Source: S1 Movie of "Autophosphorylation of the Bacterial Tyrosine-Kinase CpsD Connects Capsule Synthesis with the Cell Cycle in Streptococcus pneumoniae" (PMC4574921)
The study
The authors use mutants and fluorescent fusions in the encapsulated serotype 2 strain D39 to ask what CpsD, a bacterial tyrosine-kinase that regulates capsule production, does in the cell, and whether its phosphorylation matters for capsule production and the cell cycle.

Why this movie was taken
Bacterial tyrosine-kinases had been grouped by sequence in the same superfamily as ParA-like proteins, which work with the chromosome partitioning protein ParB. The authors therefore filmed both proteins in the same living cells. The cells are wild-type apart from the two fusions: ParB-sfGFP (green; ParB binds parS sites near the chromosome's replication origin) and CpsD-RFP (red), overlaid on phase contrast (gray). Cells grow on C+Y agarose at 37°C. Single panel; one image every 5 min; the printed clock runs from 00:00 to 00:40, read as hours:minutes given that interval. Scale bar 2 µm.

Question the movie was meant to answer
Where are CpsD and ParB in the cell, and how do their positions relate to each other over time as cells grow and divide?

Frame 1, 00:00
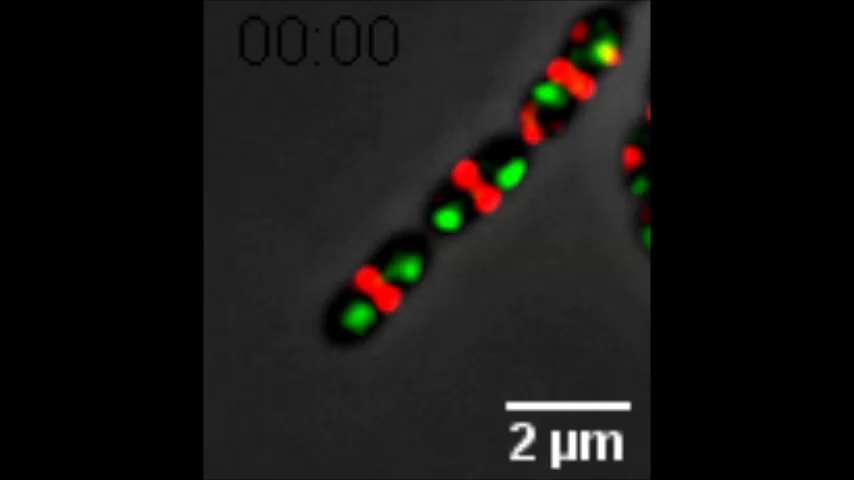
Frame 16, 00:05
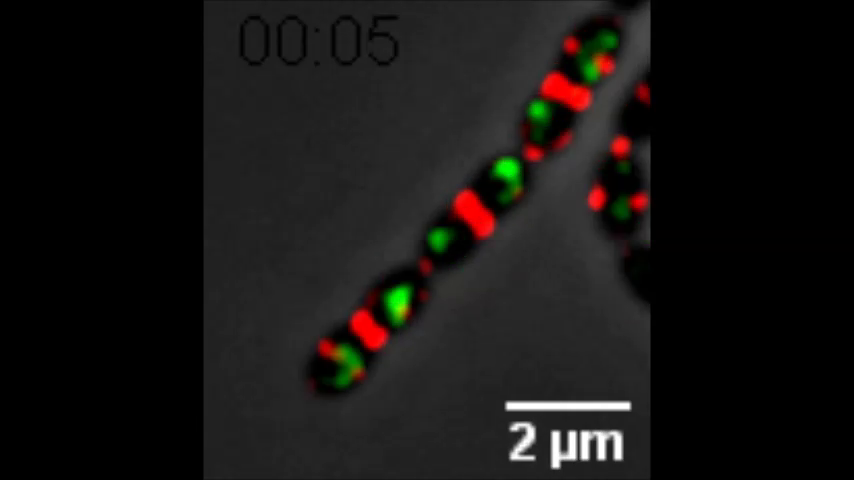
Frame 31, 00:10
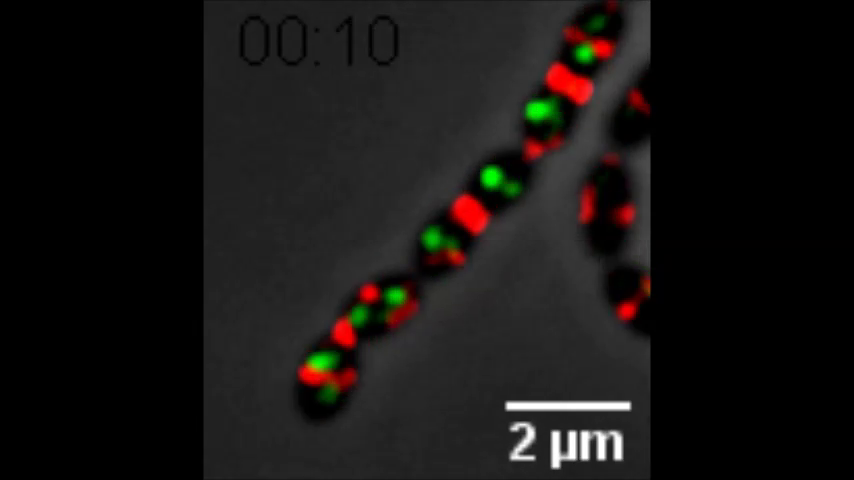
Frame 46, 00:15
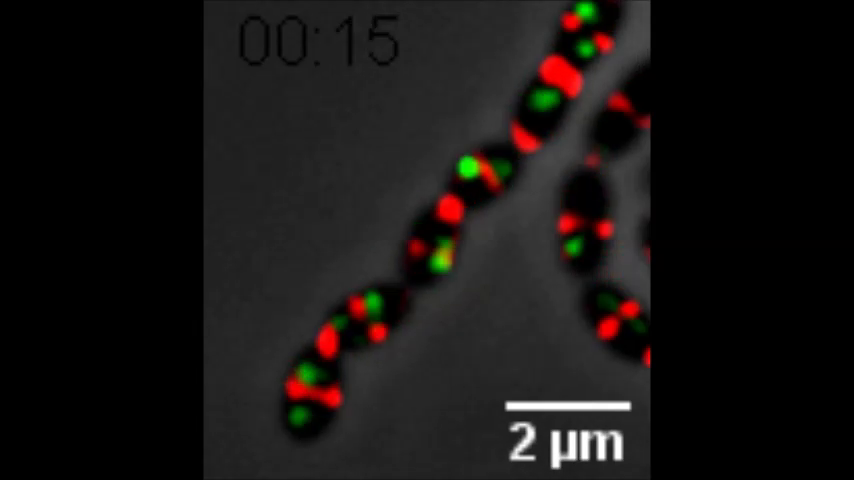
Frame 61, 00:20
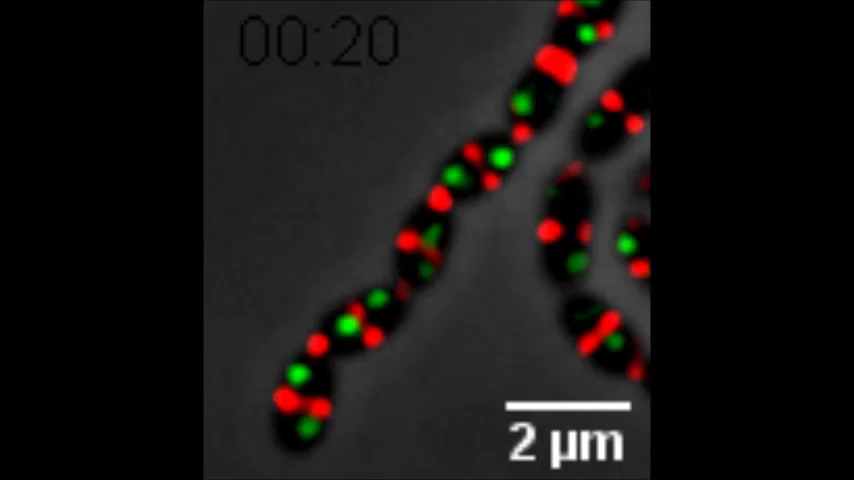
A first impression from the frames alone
CpsD and ParB touch mainly when a new division site is young and origins are still unresolved. Seen: the strongest overlap occurs where CpsD is just appearing and ParB is one mass or an arc. It is nearly gone once ParB lies in two foci around a mature band. At 00:05 the ParB arc in the outermost half reaches toward both CpsD spots. Known: CpsD belongs by sequence to a superfamily with ParA-like proteins, and ParB works with ParA-like partners. Inference: a brief interaction between nascent CpsD and origin complexes could take place before segregation. Chance proximity in a sub-micrometre cell, plus blur, could give the same pattern.

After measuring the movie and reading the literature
Capsule kinase and origin marker briefly overlap early
In five of five pneumococcal cell halves that could be compared, the capsule kinase CpsD overlapped the chromosome-origin marker ParB more when the new division site was young than later, as the source paper already reports, but a left-right flipped copy of ParB overlaps just as much and falls the same way, so the movie alone gives no sign of specific contact.

The test that would support specific contact came out against it, and the best control, ParB filmed beside an unrelated ring protein, is not in the available material.

Pneumococci start the next division site in each cell half before the parent has finished dividing. The question was whether CpsD, on reaching such a site, meets the chromosome origins marked by ParB, and whether that suggests an interaction.

The observation stands. The movie has nine true images, and six cell halves of one chain can be followed. In all five where CpsD arrival was filmed, ParB was already at the equator one image before. When CpsD appears, about a quarter of ParB lies in CpsD-positive pixels, falling to 0.16 after ten minutes and 0.08 later. Five of five comparable halves fall, and this survives redrawing the axes. The four named examples are real. It is uneven: four of eleven young images are no higher than the later mean, and one mature site still scores 0.30. Moving the assigned onset five minutes earlier removes the difference, because images before CpsD are then included.

The interpretation is weaker. If the proteins sought each other, real overlap should beat ParB flipped across the cell. It does not: 0.26 against 0.30, and the flipped copy falls in five of five halves too. ParB from another site of the same age gives 0.32 at first appearance, more than the real 0.26, and 0.21 five minutes later, slightly less. Power is low: only a sizeable specific fraction would have shown. Inference: a shared equator followed by origin separation is sufficient. Cause and mechanism are untested here.

The source paper already reports this. It says CpsD co-localizes briefly with ParB at the future division site, marks it with arrows on stills of this movie, and infers a physical interaction. It supports binding by microscale thermophoresis (KD about 7 uM, 14 uM for the YF form) and co-immunoprecipitation, with a BSA control scored as no binding, and draws a model. Two of its four arrows sit poorly with a short contact at young sites: B1 at 10 min scores 0.09, and B1 at 30 min is mature.

One leftover: in one of five halves (C1), two ParB foci lie apart along the axis one image before CpsD is clear. One case at five-minute spacing settles nothing.

Left as new: a count and controls on one chain. Verdict: confirmed, partly supported because of the paper's biochemistry rather than the movie, already in the source paper, low interest.

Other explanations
(1) Specific brief CpsD-ParB contact visibly raising overlap: about 20%. For: C2 0 min (0.54, flipped 0.29) and B1 15 min (0.63, flipped 0.59); paper's binding, KD about 7 uM, and co-immunoprecipitation, weaker with 3YF. Against: flip and first-appearance mismatch controls; B1 10 min 0.09 against flipped 0.62. The needed test, ParB filmed with an unrelated ring protein, does not exist in the material; Fig 5C shows FtsZ-GFP without ParB. Proteins that bind in a test tube need not do so at this moment. (2) Blur, processing or channel offset as sole cause: about 5%. Absolute overlap depends on offset (young 0.17-0.34 over 8 px shifts), but the fall survives small offsets; red near 255 at mature bands enlarges red late and works against the fall. (3) ParB bleaching: unlikely; the score is a fraction of remaining ParB and foci visibly part. (4) CpsD triggers origin separation: cannot be decided at 5 min.

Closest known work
PMC4574921 (source, opened): same movie, same transient overlap, same inference, plus biochemistry. Left as new: only the counted time course and the flip, mismatch and offset controls on one chain, which is a check, not a discovery. PMC9216600 (Wze/CpsD partners and septal capsule, opened by keyword): cites the source; no ParB hit. PMC11500499 (RocS, opened by keyword): no CpsD hit. PMC13042908 (not opened; abstract start): RocS interacts with ParB. PMC5530652 (van Raaphorst 2017; tried, not in the open collection): title only, likely relevant to origins at division sites.

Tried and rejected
A min(R,G) overlap score was dropped: it is inflated when red is nearly absent (A1 at 0 min 0.75 with no overlapping pixels). Pearson correlation is negative at every stage, and at first appearance lower than flipped (-0.21 vs -0.08), which is against contact. Automatic onset from red maximum alone failed from septal spill (B1 0 min 109, C1 0 min 200), so onsets rest partly on eye; shifting them 5 min earlier removes the difference. Axial flip gave 0.30 and 0.25 against 0.26. My earlier use of B2 as a case of origins separating before CpsD is withdrawn. Neighbouring chain cells were not counted. Four searches gave no independent report of CpsD-ParB overlap.

